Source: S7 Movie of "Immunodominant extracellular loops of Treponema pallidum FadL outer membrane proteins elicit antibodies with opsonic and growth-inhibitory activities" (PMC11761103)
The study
The authors display extracellular loops of outer membrane proteins of the syphilis spirochete T. pallidum subsp. pallidum on a protein scaffold, immunise rabbits and mice with them, and test what the resulting sera, and sera from infected animals, do to the spirochetes.

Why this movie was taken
Spirochetes were grown with Sf1Ep cottontail rabbit epithelial cells in TpCM-2 medium under low oxygen (1.5% O2) for seven days with 5% heat-inactivated mouse serum. This movie is the condition with pooled normal mouse serum (from uninfected, unimmunised mice), for comparison with sera from infected or immunised mice. The strain is probably Nichols; this caption does not name it, but those of the companion movies do. It is a single-panel darkfield microscopy movie with no fluorescent marker: anything that scatters light looks bright on a dark background. No clock or scale bar is visible in the two frames supplied, and frame interval and magnification are not stated.

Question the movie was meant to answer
After seven days with normal mouse serum, what do the spirochetes look like, do they move, and is anything else present in the field?

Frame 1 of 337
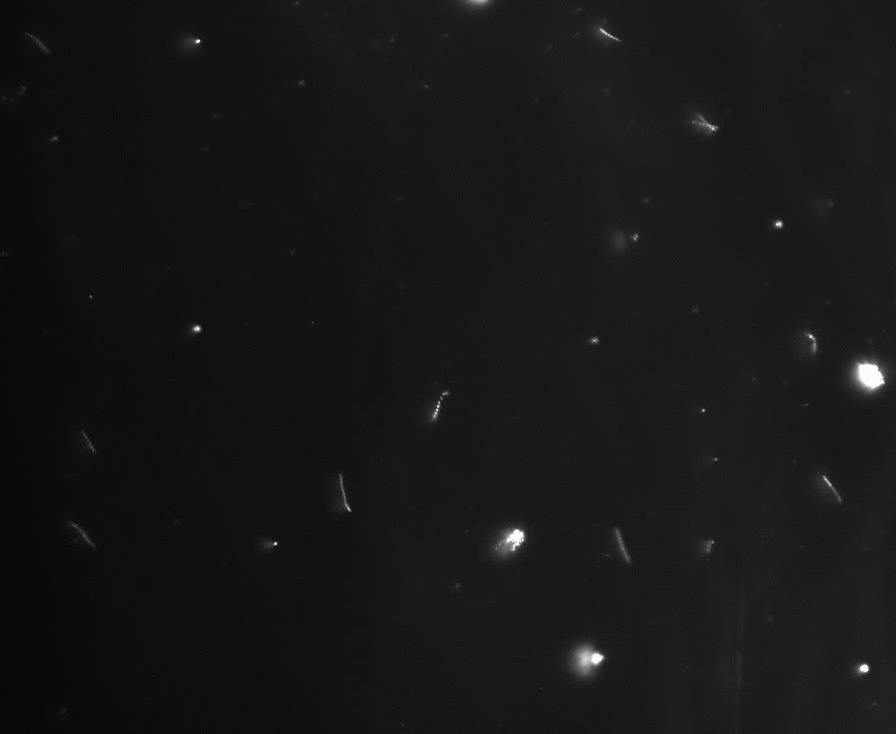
The slender cells here are *Treponema pallidum*, and about a dozen are recognisable, mostly lying singly and well apart. Several appear as rows of evenly spaced bright dots, because successive turns of the coiled cell body scatter light; this regular coiling suggests that their cell envelope is still intact. From other work, flagella rotate inside the periplasm, between the peptidoglycan and a fragile outer membrane, and drive the whole body to rotate and bend. That outer membrane carries few exposed proteins, so antibodies have sparse targets. The spirochete also depends on host cells and low oxygen, and in such co-cultures it doubles only about every one and a half to two days.

The experiment asks whether serum antibodies that bind outer membrane protein loops harm the organism. Heat inactivation removes complement killing, and normal mouse serum should lack specific antibodies, so this is the baseline.

After seven days, most cells keep a slender form. Some are bent or curved, and one V-shaped figure could be two touching cells or one sharply flexed cell. The bright irregular clumps are probably Sf1Ep debris or aggregates, though trapped spirochetes cannot be excluded; smaller spots could be particles or spirochetes seen end-on. One frame cannot show motility.

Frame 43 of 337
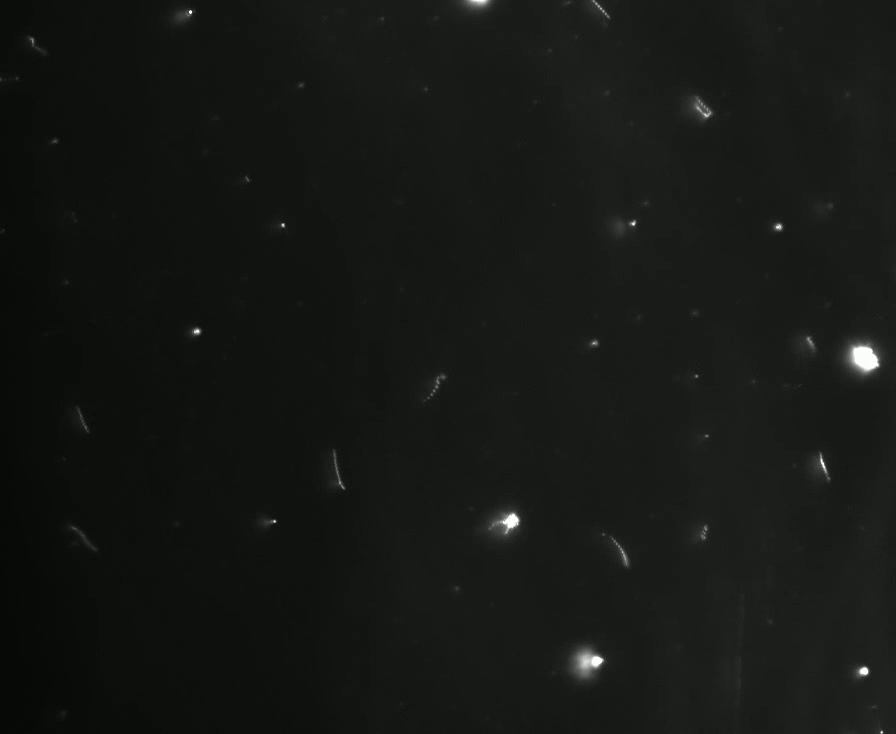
The spirochetes are flexing, which is the first evidence here that they are alive and motile after seven days with normal mouse serum. One in the lower right of the field keeps its lower end in place and stays nearly straight, then bows into an arc with its coils resolved as dots; the central one repeatedly changes its curve and hooked end. Periplasmic flagella turning against the cell body probably drive this, although tilting through the focal plane could account for some changes.

None of the cells I can follow clearly swims. Several spirochetes shift the same way by about the same distance as the clumps, so fluid flow carries them, while other cells and spots hold position, probably stuck to the glass. In liquid of low viscosity, *T. pallidum* is known to flex and rotate with little net travel.

The V-shaped figure now shows two nearly parallel beaded arms joined at one end, still compatible with a folded cell or a pair. One drifting clump shows short projections, possibly attached spirochetes.

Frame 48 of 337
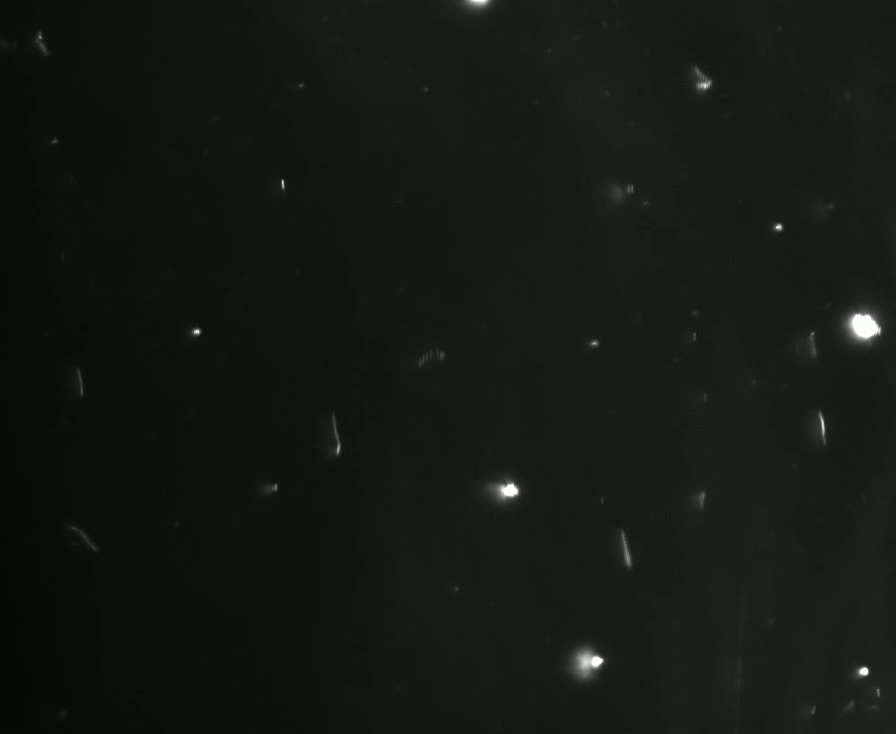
The spirochete anchored in the lower right of the field keeps flexing: it straightens from its arc, then bows again, while its lower end stays in place. These reversals come before the surrounding fluid surges, so they favour the cell's own flagella-driven bending. Its final straightening is different: it coincides with the surge, as the free end swings from about 24° to 11° off the new flow direction, so drag on a body held by one pole is the likelier cause. A folded cell in the upper left corner opens out and swings the same way about its own fixed lower end. The small spot beside the tip of the anchored cell's arc drifts off and was a separate particle.

The free cells hardly travel at first; then, in the last two frames, they jump together toward the top of the field with the clumps and specks, by about half a body length per frame, so this is a burst of flow, not swimming. The arched cell at lower left and one beside the largest clump hold position against it, probably stuck to the glass; the latter still changes shape, so it is probably active too.

Drifting cells lose their dotted look because beads smear during exposure, so this is not uncoiling or envelope damage. The central cell's altered outline and the clump's lost projections cannot be interpreted here.

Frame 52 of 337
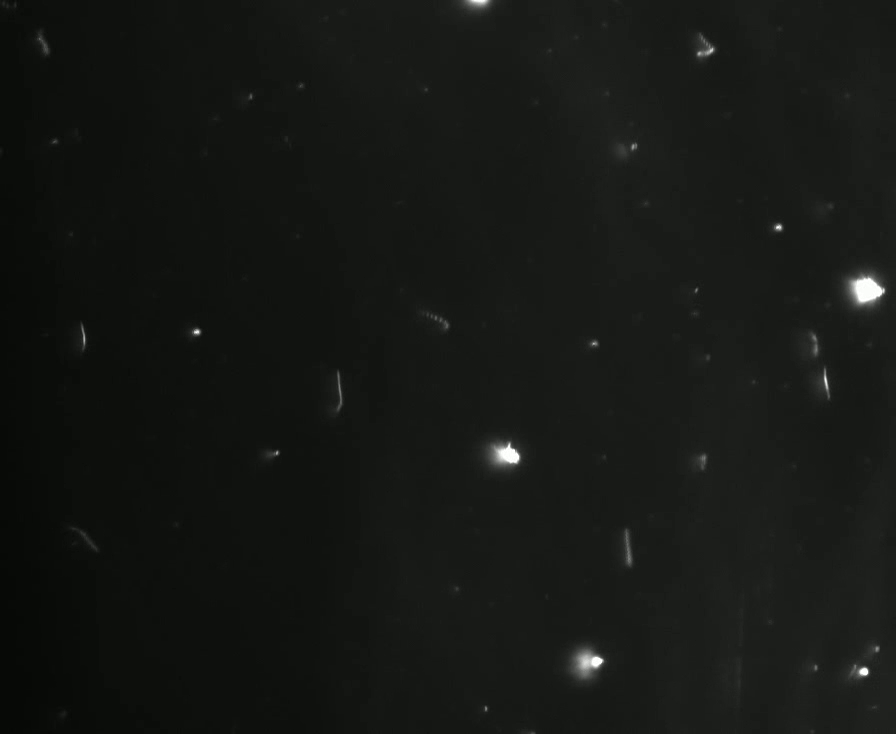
The spirochetes are still being carried by the flow, which is now slowing, and none clearly swims. Free cells and clumps move together toward the top of the field in shrinking steps. The arched cell at lower left and the cell beside the largest clump's path stay put, supporting attachment to the glass. Some free cells travel slightly farther than the clumps, but so does a small speck, so they probably ride in faster fluid at another depth.

The anchored lower-right cell stays nearly straight but swings on about its fixed lower end until it lies within about 5° of vertical, close to the flow direction. It behaves like a weathervane, as a body held by one pole should, whereas the arched cell keeps its angle, so it is probably held along its length or at both ends.

The central cell reverses its slope over successive frames and ends with a hooked tip, probably by flexing or rolling, although shear could help turn it. Its regular dots sharpen again as drift slows, supporting motion smear and an intact coil. The attached cell beside the clump straightens, then bows, a stronger sign of flagella-driven bending.

The V-shaped figure holds together, and the central clump again shows a short projection, possibly a spirochete.

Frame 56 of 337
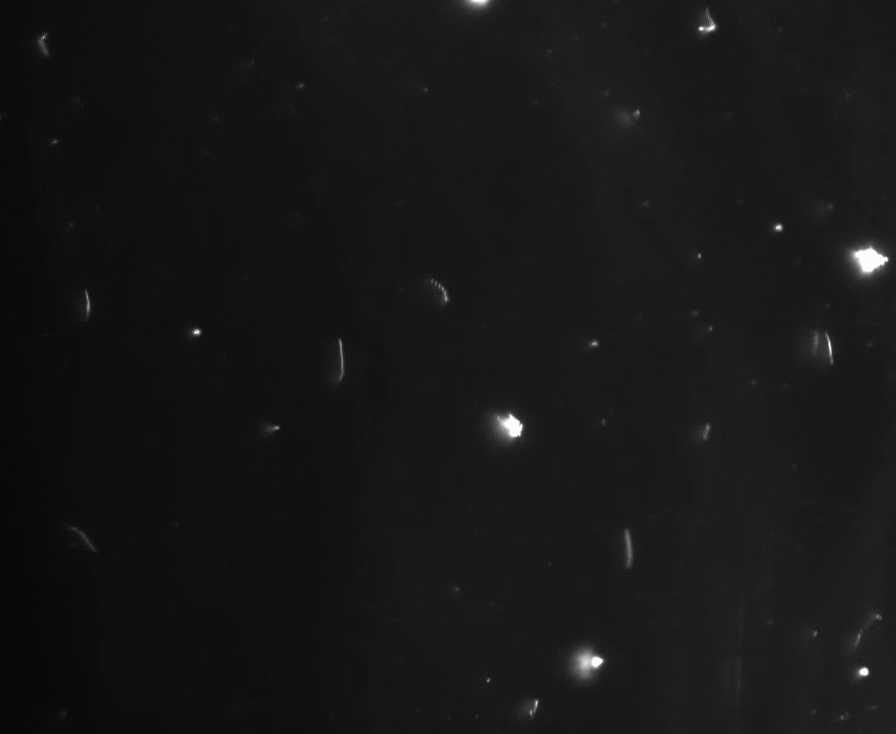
The free spirochetes keep bending while a gradually slowing flow carries them, so the bending is probably their own, with no clear swimming. The central cell curls into a tight arc, extends, then arcs again with regular dots along its coil, while its drift slows only gradually. This repeated reversal favours torque from periplasmic flagella over shear, although rolling may change its apparent curve too. Free cells travel about as far as nearby specks and slightly farther than the clumps, as passive riders at different depths would.

The attached cell below the largest clump bows, then straightens, as a free cell drifts close alongside. No contact or capture is evident, and a slight push from displaced fluid cannot be ruled out. The anchored lower-right cell, now lying along the flow, flexes only weakly.

Another slender spirochete is carried clear of a fixed bright spot near the lower right corner, so the two were separate objects. A further probable cell enters from the lower edge. The V-shaped figure changes outline but stays joined.

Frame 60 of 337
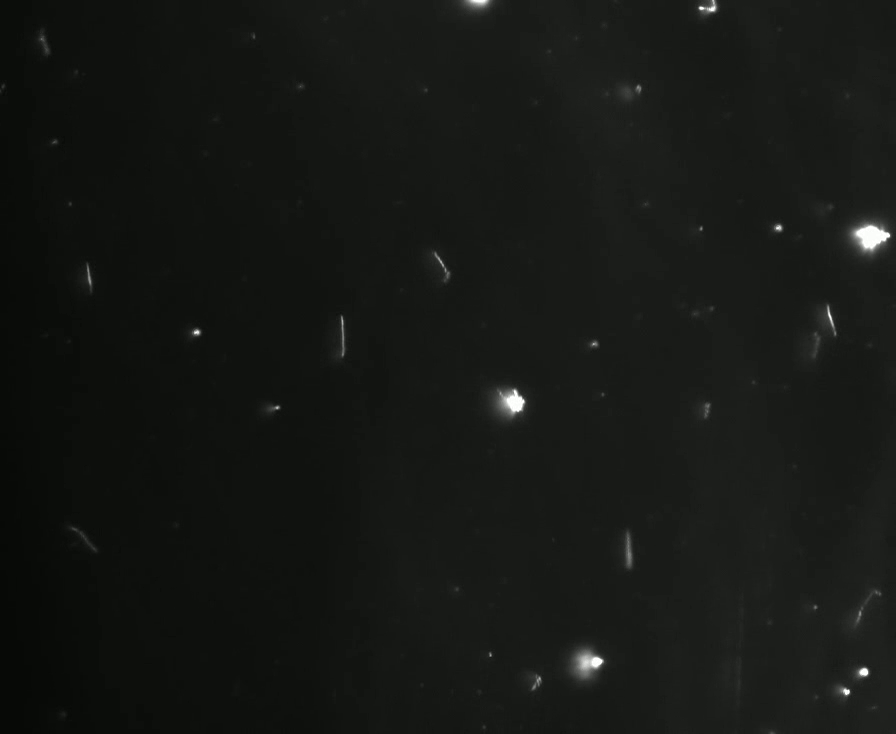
Both free and attached spirochetes keep bending while the flow carries the free ones more slowly, so motility persists independently of transport. The central cell opens from its tight arc into a nearly straight body, then bends again near its lower end; the long free cell to its left bows, then straightens. Both travel about as far as the clumps, so neither shows clear swimming, only changes of shape without net progress. Rolling could still contribute to the apparent straightening.

The attached cell below the largest clump tilts and develops a hooked upper end while its position holds. It stays hooked as its passing neighbour moves clear, which weakens the idea that displaced fluid was bending it and shows no lasting contact between them. Flagellar torque acting on a tethered body is the likelier cause.

The cell that entered from the lower edge now looks folded or crossed, possibly two cells. The central clump again shows short projections, still only possibly spirochetes. The arched lower-left cell remains fixed and unchanged.

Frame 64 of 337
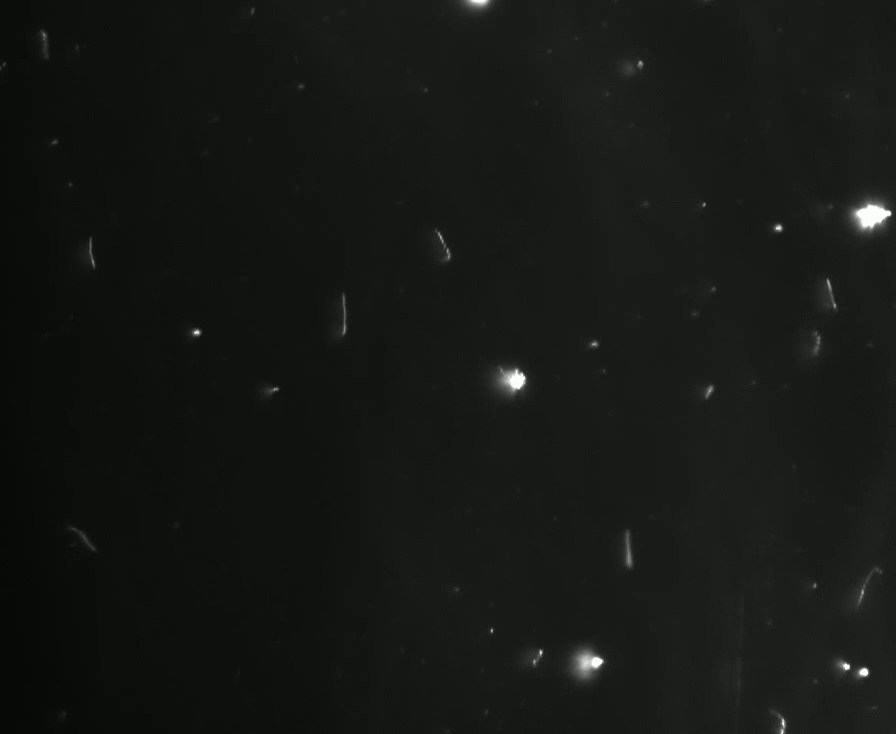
The spirochetes go on bending and recovering while a slowing flow carries the free ones along. The long free cell left of centre bows, holds the curve for a few frames, then straightens with a slight hook at its lower end; the free cell below the largest clump bows more weakly and recovers. Cells at different places doing this out of step while sharing one drift suggests that each is driven by its own periplasmic flagella, although rolling may exaggerate the curves. The free cells travel about as far as nearby specks, so clear swimming is still absent.

The folded or crossed figure near the lower edge opens into one slanted, dotted line, making a single flexed cell more likely than a pair. The attached cell below the largest clump curves again in place, its coils showing as dots, whereas the arched lower-left cell remains unchanged here. The anchored cell lies almost exactly along the flow, which would damp sideways bending. The V-shaped figure drifts out unresolved, and another beaded, curved spirochete enters from below.

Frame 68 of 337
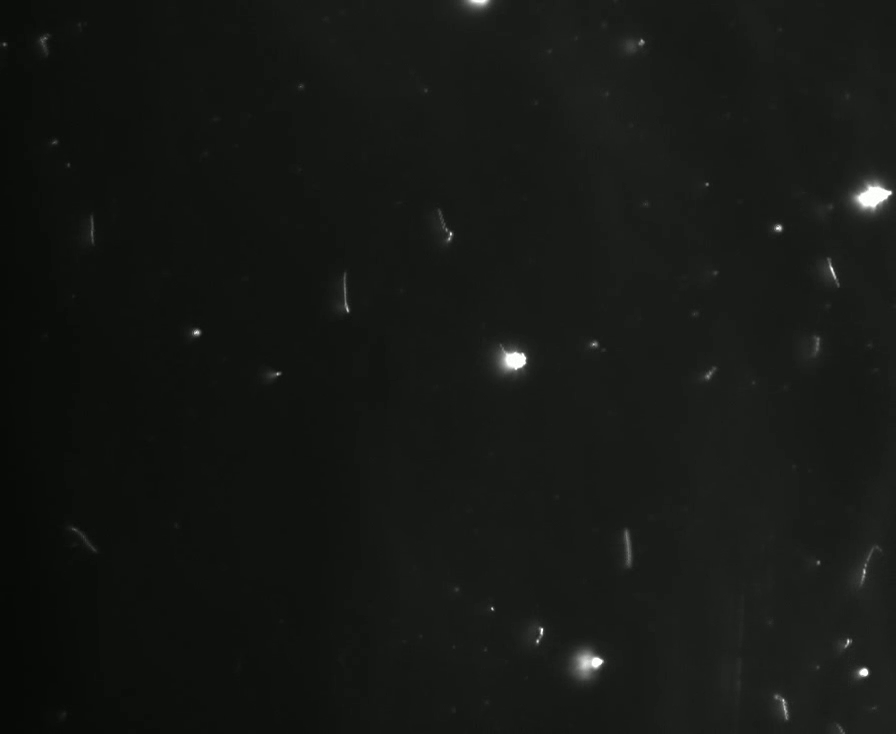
The spirochetes keep flexing while a slightly slower flow carries the free ones, so motility persists without clear swimming. The central cell stays almost straight at first, then kinks sharply at its lower end while its upper body keeps its slant. Bending confined to one end fits local torque from periplasmic flagella, which in treponemes are anchored near both cell poles, although rolling could bring an existing hook into view. The long free cell to its left bows only slightly.

A cell near the upper left corner holds position as specks drift past. Its lower end has not moved since the start, its body has swung toward the flow like that of the anchored cell, and its free upper end now turns from straight to hooked, so it is probably another active cell held by one pole. The attached cell below the largest clump bows again and partly recovers; the arched and anchored cells barely change.

One of the paired bright spots near the lower right corner drifts free and lengthens into a short, uneven line, so it may be a spirochete tilting out of an end-on view. The beaded cell entering from below is now in full view, with a hooked upper end.

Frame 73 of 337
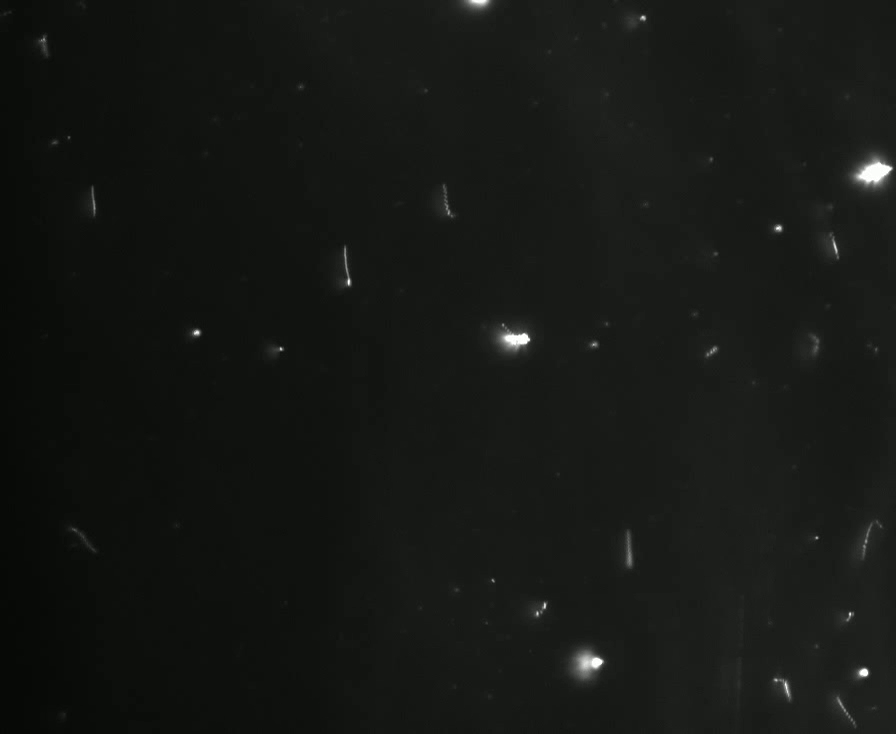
The spirochetes keep bending as a slowing flow carries the free ones, again with no clear swimming. The central cell loses the sharp kink at its lower end, briefly looks almost straight, then turns more upright with a small hook and its coils resolved as regular dots. A kink that relaxes this quickly is flexible bending of an intact cell rather than lasting damage, probably from periplasmic flagella, although rolling could also hide the bend.

The attached cell below the largest clump stays put and curves from nearly straight into a hook, so it is still active. The anchored lower-right cell flexes only slightly, and the arched cell not at all.

A free cell near the lower right corner sharpens its upper hook as it drifts, while another spirochete enters from below, straight and evenly beaded. The central clump changes outline as if tumbling, and its projection now looks beaded, strengthening the case for an attached spirochete without proving it.

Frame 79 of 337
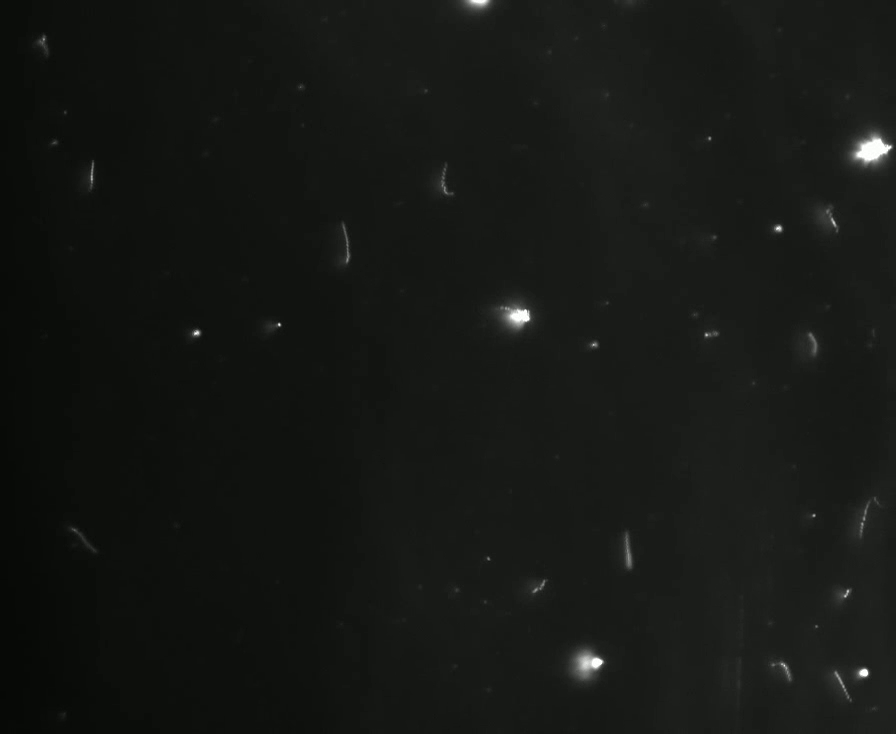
The spirochetes keep flexing as the drift goes on slowing, and none clearly swims. The central cell hooks at its lower end, straightens, then hooks again into an L-shaped curve with its coils still resolved as dots, so the bend that relaxed earlier returns. Such repeated, reversible bending near one end fits periplasmic flagella acting on an intact, flexible body, although rolling could hide and reveal a fixed hook. The long free cell to its left bows more gradually, out of step with it.

The attached cell below the largest clump opens toward straight and then curves smoothly again without moving. The arched and anchored cells barely change.

Near the lower right corner, one free cell rounds its angular hook into an arc, while its beaded neighbour stays straight. The central clump's projection swings to lie nearly level and resolves as a row of dots, which further favours an attached spirochete; the clump's tumbling could explain the swing, so it does not show that this cell is active.

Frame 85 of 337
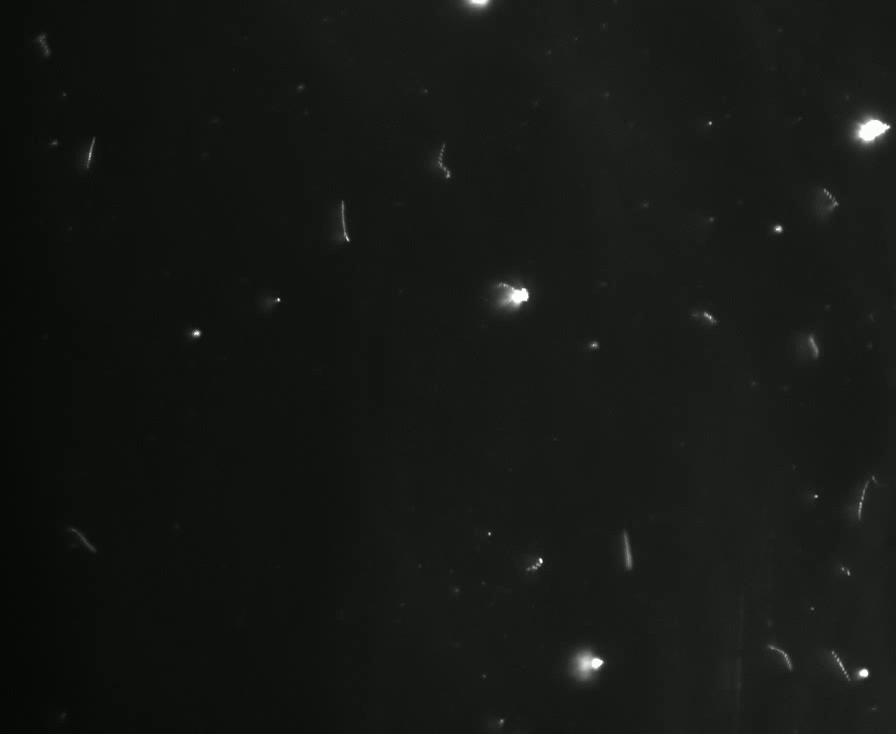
The spirochetes keep bending while the slow flow carries free cells and clumps along by almost the same distance, so there is still no clear swimming. The central cell opens its L-shaped hook, angles at mid-body, straightens, then angles again with its dots crisp. A bend that now appears along the body as well as at the end shows flexibility beyond one terminal hook, probably from periplasmic flagella, although rolling could shift its apparent place.

The free cell below the largest clump changes from a slanted line to an even row of dots, while the attached cell beneath it goes from an arc through a slight angle to nearly straight, without moving. The anchored lower-right and arched cells barely change.

The short cell right of the central clump turns from a level row of dots into a line slanting the other way. It slanted in the opposite direction earlier, so this is one spirochete swinging through level, by tumbling or flexing. The central clump's beaded projection becomes harder to resolve, leaving its identity open.

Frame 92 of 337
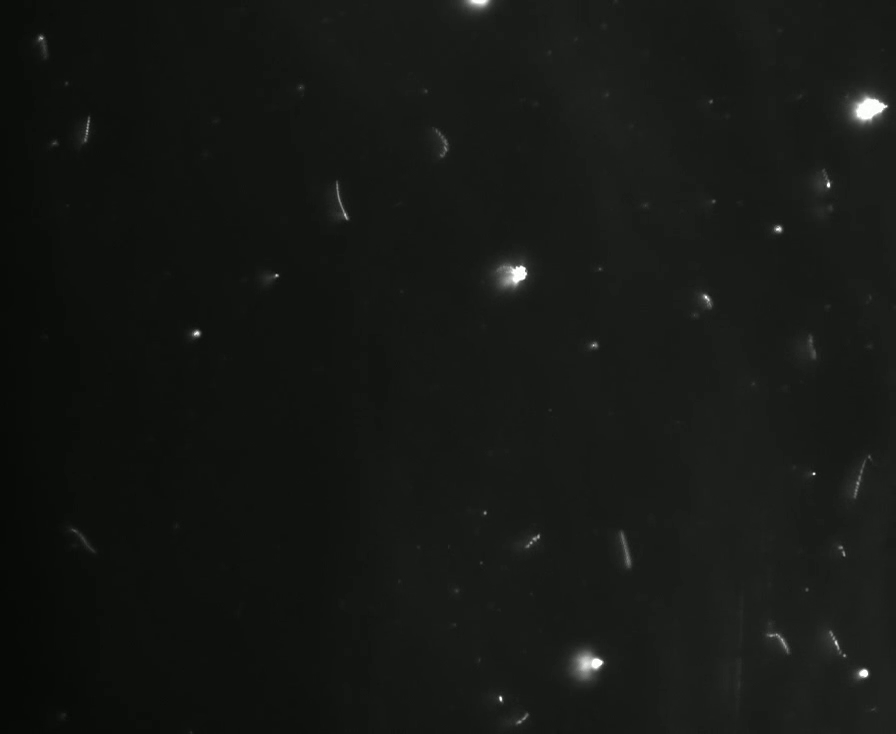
The central spirochete reverses its curvature, the clearest shape change here: its angled body straightens, holds a slant, then bows the opposite way into an even arc of dots. Flagella-driven flexing would do this, but so would a half-roll of a curved cell, straight-looking at mid-turn, so rotation, itself part of treponemal motility, is a serious alternative. The cell travels no farther than the clumps, so it still shows no clear swimming. The long free cell beside it loses its terminal hook and bows gently.

The attached cell below the largest clump bows and relaxes in place, while the anchored one bends slightly and tilts about its fixed lower end. The arched cell barely changes.

The free cell below that clump shortens to a bright tip with a faint tail, probably tilting through the focal plane rather than breaking up. Conversely, a bright spot left of the anchored cell opens into a short beaded row, supporting the idea that some spots are spirochetes. Another probable cell enters from the lower edge.

